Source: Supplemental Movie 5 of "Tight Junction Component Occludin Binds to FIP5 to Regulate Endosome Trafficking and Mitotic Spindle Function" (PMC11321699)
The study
The authors examine mammary glands and cultured mammary epithelial cells with and without Occludin, and ask what this transmembrane protein, known from tight junctions and the plasma membrane, does in epithelial branching and in cell division.

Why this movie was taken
It is part of the description of where OCLN is during mitosis. A live HC11 cell (mouse mammary epithelial line) expresses OCLN tagged at its N-terminus with blue fluorescent protein (BFP-OCLN, shown in green). Microtubules are labelled with a live tubulin dye (red; SPY650-tubulin according to the methods). The text places the recording in prophase. The centrosome has no marker of its own; in the related figure its position is inferred from the spindle. Single panel, one cell, 224 by 224 pixels. The printed clock runs from -1000 ms to 1800 ms; many of the 50 file frames are repeats. What time zero marks is not stated. No scale bar is visible in the frames.

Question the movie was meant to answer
Where is OCLN in the dividing cell, and does its position relative to the microtubule structure change over time?

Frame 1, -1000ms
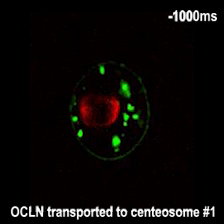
This is a single mouse mammary epithelial cell entering division, a stage at which the microtubule network is rebuilt around two centrosomes into a spindle. Occludin spans the membrane four times, so away from the surface it should travel in vesicles. In interphase cells, dynein can carry such cargo toward centrosomes at around a micrometre per second, so even a recording of under three seconds could catch a run. The test is whether BFP-OCLN changes position relative to the microtubules; the caption's "transported to centrosome" is the authors' reading, which one frame cannot show.

The cell has a smooth, rounded outline, as expected in mitosis, traced by a faint rim of OCLN at the plasma membrane. Most of the bright OCLN is in about eight larger bodies and a few dim specks, probably endosomes or other vesicle clusters, although aggregates of overexpressed protein would look similar. The tubulin is concentrated in two facing crescents around a dim core, which fits microtubules gathering at two poles around the chromosomes, perhaps later than early prophase; DNA and centrosomes are unlabelled. Several OCLN bodies lie just outside one crescent, in the wider cytoplasm on that side, while others sit near the cortex. None clearly overlaps the tubulin yet.

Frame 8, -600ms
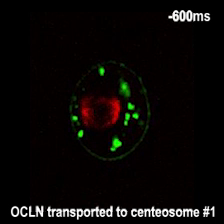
Most OCLN bodies are jostling in place rather than running toward the microtubules. In these 400 ms the clearest movement is in the large body farthest from the tubulin structure along the cell's long axis. Its small, dim companion brightens, comes into contact and then swings round to its side, while the main body becomes more lobed. Such independently moving parts fit a cluster of tethered or docked vesicles better than one rigid aggregate, although a soft aggregate turning, or parts drifting through focus, could look similar.

Beside the nearer crescent, the closest body and its small partner stay together and shift slightly outward, so OCLN has not closed the gap to the tubulin. At the opposite end of the cell, a compact body under the cortex edges inward by about 0.3 µm if the cell is 15-20 µm across, while the membrane rim stays still. A dynein-driven run at a micrometre per second would cover about 0.4 µm here, so this could be slow transport, but one step this small could also be diffusion. The other cortical bodies hardly move. The two tubulin crescents persist with small changes in texture, too little to show spindle remodelling.

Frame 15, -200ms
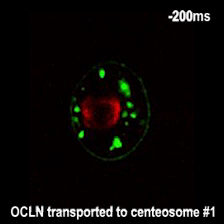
The OCLN bodies flanking the tubulin structure now move independently, and one closes in on it. Beside the nearer crescent, the closest body separates from its small partner and approaches the microtubules, mostly in the first 200 ms. It then dims while remaining outside the brightest tubulin. Its partner stays behind and dims too, while two neighbours shift inward less. If the cell is about 15-20 µm across, the leading body covered roughly 0.7 µm, fast enough for dynein. That fits minus-end transport along astral microtubules too faint to see here, but one short step could also be confined diffusion.

The compact body under the cortex keeps edging inward without changing shape, by a further 0.4-0.5 µm. That is near one micrometre per second and in the same direction as before, so slow directed transport becomes more likely for it. Near the opposite crescent, a faint OCLN body slides along its outer side and brightens as the neighbour by the cortex dims. Opposite changes probably reflect movement through focus, although exchange of cargo cannot be excluded. The body that had swung its companion around stays put, so movement is selective. The crescents keep their arrangement, and OCLN has not visibly reached a pole.

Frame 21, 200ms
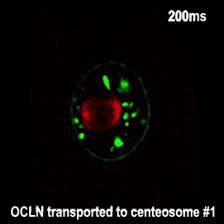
An OCLN carrier now dashes inward from near the cortex, while two bodies beside the nearer tubulin crescent fail to complete their approach. In the first 200 ms one of these divides in two. The inner part comes close to the crescent's outer edge, then brightens but stops just short, while the outer part lags. A vesicle cluster pulled apart by motors would do this, though two overlapping vesicles separating would look the same.

In the next 200 ms, the compact cortical body that had been edging inward leaves its place and stretches into a rod, its narrow tip aimed at the same crescent. This fits a membrane carrier drawn from its front along a microtubule. Its total signal rises by about two-fifths as it lengthens, so a tubule seen partly end-on has probably also tilted into focus. On the same assumed cell size its centre moved about 1.5-2 µm, at 8-10 µm/s. In HeLaM cells, dynein-dependent endosome bursts peak near 8 µm/s [PMC3167862], so motor pulling is possible, but the speed is at or above that limit and tilting could exaggerate it.

The body that approached earlier brightens again but slips back over about half its advance, so its dimming was probably focus. Beside the opposite crescent the earlier exchange reverses, with one body fading as its neighbour by the cortex recovers. Arrival at a centrosome remains unproven.

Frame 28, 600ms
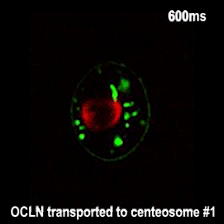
The OCLN rod continues toward the nearer tubulin crescent, and its tip now overlaps the crescent's end, the first OCLN in this movie to meet bright tubulin. It moves tip-first in two similar steps and develops a bend. Directed travel over about 0.4 s argues strongly against confined diffusion and fits a tubular carrier pulled along a curved astral microtubule, probably by dynein. The rod is much longer than its step between time points, so motion blur cannot explain most of its length.

On the assumed cell size it covers about 2.5 µm, near 6 µm/s and slower than its departure. In HeLaM cells, endosomes can cover 3 µm at up to about 6 µm/s [PMC3167862], so this speed is high for dynein but not out of reach. A faint OCLN spot appears inside the cortex behind the rod, perhaps another carrier or membrane left behind.

Elsewhere movement is not inward. The bodies beside the crescent stall or slip slightly outward, so the rod alone keeps advancing. The large distant body separates from its small companion, which dims on its cortical side. Overlap in one image shows neither attachment nor arrival at the unmarked centrosome.

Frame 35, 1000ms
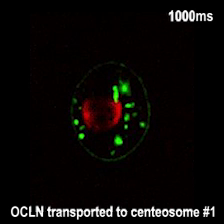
The OCLN carrier has stopped its fast run and now appears held where its tip meets the nearer tubulin crescent. The tip stays at the crescent's end, advancing only about 0.3 µm in 400 ms on the assumed cell size, while the trailing end swings sideways and the bend largely straightens. Pivoting about a nearly fixed tip fits a tubule caught at its front, perhaps by motors stalled among dense microtubules near a pole or by a tether there. A rod lying above or below the crescent could look the same, so attachment and arrival at the centrosome are still inferences.

The rod narrows behind its front part, which could precede fission, but no piece separates. The faint spot behind it fades, giving no sign of lasting membrane left in its wake. The large diffuse OCLN body next to the rod brightens and its centre shifts about 0.7 µm toward the crescent's end, so the carrier may be gaining a neighbour, although a change in focus or shape could also move the centre. The bodies along the crescent's flank make no net approach; a cortical one brightens as another farther in dims, probably through focus. Only one carrier touches the crescent, and the tubulin arrangement persists.

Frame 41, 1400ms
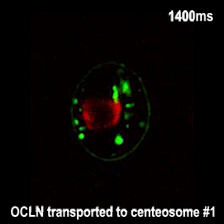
The OCLN carrier stays parked at the nearer tubulin crescent, now without the sideways swing. Its tip extends only slightly farther over the crescent's end while its rear stays put, so on the assumed cell size any advance is about 0.2 µm. Having kept that contact for about 0.8 s after a fast approach, the carrier is more likely held there than merely passing over the microtubules. Motors stalled in a dense array or a tether near the pole could hold it, but a stationary rod at another depth remains possible. Its rear half thins without fission, through narrowing or loss of focus.

Several OCLN bodies beside this crescent and near the adjacent cortex dim almost in place, while the large distant body stays bright and a small one near the opposite crescent brightens. That argues against general bleaching and favours drift through focus, not delivery. A faint spot is visible inside the cortex above the diffuse body beside the rod. It lies about 4 µm from where the rod's departure left its brief spot, so it is probably a separate carrier and not membrane from that wake. The tubulin changes only in texture, still in two crescents.

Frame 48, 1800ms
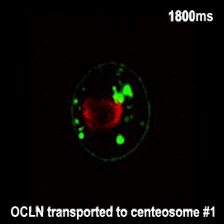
OCLN now accumulates where the parked carrier meets the nearer tubulin crescent. The carrier's front widens and then gains a second bright lobe on the side facing the diffuse body, making a mass roughly 2 µm across on the assumed cell size that overlaps the crescent's end, while its thin rear stays attached. The thinning noted earlier has therefore not led to fission. The large diffuse body shifts about 0.7 µm, mainly toward the level of the crescent's end. A faint bridge appears first, and the two bodies are then joined by bright, continuous OCLN signal.

Carriers converging on one minus-end site, then clustering or fusing, would do this, although bodies stacked at different depths would also appear joined. Both partners gain well over half their earlier signal, so neither simply empties into the other, and much of the new mass has probably risen into focus or arrived from outside the plane. Dim specks lie between the cortex and this cluster, perhaps on the same route.

Bodies beside the crescent's flank dim further without visible delivery, and no similar accumulation forms at the opposite crescent. The movie supports selective OCLN movement to one end of the microtubule structure; whether that is a centrosome needs a marker.

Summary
Occludin is a membrane protein, so away from the surface it should travel on vesicles or tubules, which dynein can pull along microtubules toward a centrosome. In this dividing mammary cell, OCLN forms a faint plasma membrane rim and several bright internal bodies, probably endosomal clusters, around two tubulin crescents. From -1000 to -600 ms most bodies jostle, but a compact one under the cortex begins to edge inward, covering nearly 1 µm by time zero. By -200 ms one body beside the nearer crescent approaches it, then slips partly back. Between 0 and 200 ms the cortical body leaves its place as a rod. By 600 ms its tip overlaps the end of that crescent, after a directed run. It then stays there, pivoting by 1000 ms and nearly still at 1400 ms. By 1800 ms a larger OCLN mass forms at the contact, joined to a neighbouring body that has moved closer. The tubulin arrangement barely changes, so the cargo moves on an almost constant scaffold. Motor pulling followed by capture fits best, but no motor was seen or tested.

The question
The movie answers partly. OCLN is at the plasma membrane and in cytoplasmic bodies, and its position relative to the microtubules does change. No body clearly overlaps tubulin at -1000 or -200 ms; one carrier touches the nearer crescent at 600 ms, remains at 1000 ms, and is part of a larger accumulation at 1800 ms. Most other bodies make no lasting approach. A centrosomal destination is plausible, because OCLN is found at interphase and mitotic centrosomes in mouse neural progenitors [PMC6890460]. Arrival at one is not shown here: it is unmarked, the contact is at the crescent's end rather than its middle, and overlap in one optical plane does not prove attachment. One cell over 2.8 s cannot show how common this is.

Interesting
1. The OCLN carrier creeps at about 1 µm/s, then departs at 8-10 and continues near 6 µm/s, if the cell is 15-20 µm across. The creep matches dynein-dynactin in HeLa cells, about 1.2 µm/s [PMC13016606], and the run is near the fastest dynein-dependent endosome bursts in HeLaM cells, up to about 8 µm/s [PMC3167862]. A switch from slow to fast pulling could explain it, as could membrane recoil, cytoplasmic flow, tilting into focus or an incorrect clock. Confidence is high for directed movement, low for speed. Calibrated imaging with acute dynein inhibition or nocodazole would test it.

2. The carrier is elongated, pivots about its front and later gains a second lobe joined to another body. This could be a recycling-endosome tubule that docks and then clusters or fuses. Both partners brighten, so material entering focus probably contributes. Confidence is moderate for a flexible carrier, low for fusion. Rab11 or EEA1 markers, fast volumetric imaging and photoactivated OCLN would distinguish these.

3. OCLN accumulates at one crescent only, although bodies also lie near the other. The two poles might differ in capture, perhaps through centrosome age, or chance and focal plane could explain it. Confidence is low. Centrin and a mother-centriole marker, followed in many cells through mitosis, would test it.

